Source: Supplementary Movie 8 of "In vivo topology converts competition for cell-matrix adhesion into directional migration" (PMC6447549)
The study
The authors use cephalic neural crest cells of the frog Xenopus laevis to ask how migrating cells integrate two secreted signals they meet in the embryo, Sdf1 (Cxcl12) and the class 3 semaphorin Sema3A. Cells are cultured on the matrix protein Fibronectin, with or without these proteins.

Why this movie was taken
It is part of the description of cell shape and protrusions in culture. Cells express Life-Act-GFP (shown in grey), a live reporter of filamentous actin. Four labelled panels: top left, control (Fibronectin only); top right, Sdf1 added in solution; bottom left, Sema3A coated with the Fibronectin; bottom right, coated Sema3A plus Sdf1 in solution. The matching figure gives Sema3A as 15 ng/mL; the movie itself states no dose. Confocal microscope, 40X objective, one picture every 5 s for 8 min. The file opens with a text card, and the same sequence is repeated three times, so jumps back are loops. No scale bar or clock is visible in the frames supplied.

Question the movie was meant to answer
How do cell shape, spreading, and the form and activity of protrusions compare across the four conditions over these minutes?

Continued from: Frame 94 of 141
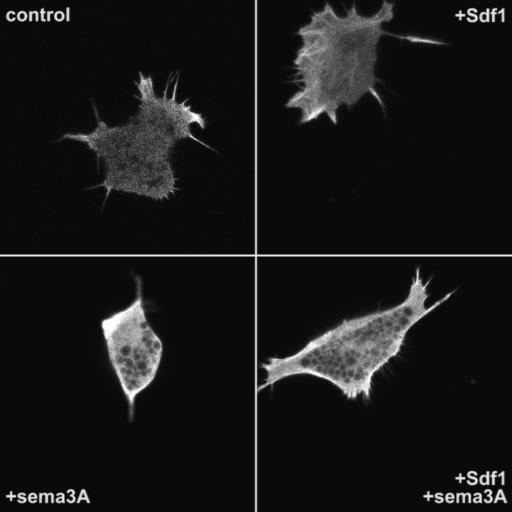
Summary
Crest cells crawl by assembling actin at protrusions that grip Fibronectin and by retracting edges that fail to hold, probably through myosin. Each loop spans 8 min, so frames are about 10 s apart. The Sdf1 cell pulled in its branched tail by about 2 min, built a ribbed fan at about 3 min, opened a second lamella at 5-6 min and merged the two by about 7 min, turning toward the second as it grew. Its body advanced relative to the remains of its stationary old strand. The control cell cycled sheets and spikes while one broad corner withdrew over the first 4 min; the rest of its body stayed largely in place. The Sema3A cell lost its tail by about 3 min, then swelled on one flank, the other and the first again between about 3.3 and 6.8 min, recovering its cortex each time and ending with thin extensions. The cell given both signals turned a spike into a sheet by about 2 min, lost its lower attachment at about 5 min, and ended elongated, with forked ends and its body displaced. Sema3A lowers active Rac in these cells (PMC8714065) and Sdf1 probably favours it, but this movie shows shape and actin, not Rac or integrin activity.

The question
The movie answers partly. The control cell is spread, with spikes and short-lived small sheets. The Sdf1 cell makes the broadest lamella and is the clearest migrator (frames 20, 67, 85, 94). The Sema3A cell is the smallest and most rounded, starting at under 60% of the control's area and falling to about 43% at 3.4 min, and makes bleb-like bulges, knobs and thin extensions but no broad sheet (20, 67, 73, 94). The cell given both signals covers about as much area as the control and keeps active arms, and its body shifts roughly half as far as the Sdf1 cell's, but without one broad front (20, 47, 94), so Sdf1 appears to restore spreading and protrusion more than a broad lamella. One cell per condition, without a scale bar, cannot establish typical behaviour or rates: in the paper's EB3 movie a Sema3A cell is likewise small and round, but an Sdf1 cell is long and narrow, and earlier work found that Sdf1 alone stabilises single-cell protrusions only slightly (PMC2913244). The loops add no replication.

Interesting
First, the Sema3A cell swells three times where Life-Act-GFP is weak, on alternating flanks, then regains an actin-rich rim (frames 67-88); the third swelling starts while the second is still drawing in. The combined-signal cell bows similarly at 87-94, but does not retract. Pressure from contraction on one side may drive the next bulge; Sema3A might weaken attachment of cortex to membrane, or poor adhesion might raise tension. I am fairly confident the Sema3A bulges are bleb-like, but not of the cause. Membrane and myosin markers, blebbistatin and bleb counts on graded Fibronectin would test this.

Second, spikes often precede sheets in the Sdf1 and combined-signal cells (56-67), and remain or lengthen when sheets recede. Bundles may scaffold branched actin. It is not a rule: the Sdf1 cell's flank lamella grows from a ruffle without leading spikes (73-79). The mechanism is a guess. Imaging Arp2/3 and fascin, then inhibiting each, would test it.

Third, the Sdf1 cell's tail fingers straighten as their tips draw in, and the remaining strand turns wavy and dim while its end, near the old branch point, stays put (56-67). Finger tips may release under tension while one older site holds after actin is lost. I am moderately confident. Imaging paxillin and membrane with traction force, and cutting strands by laser, would test it.

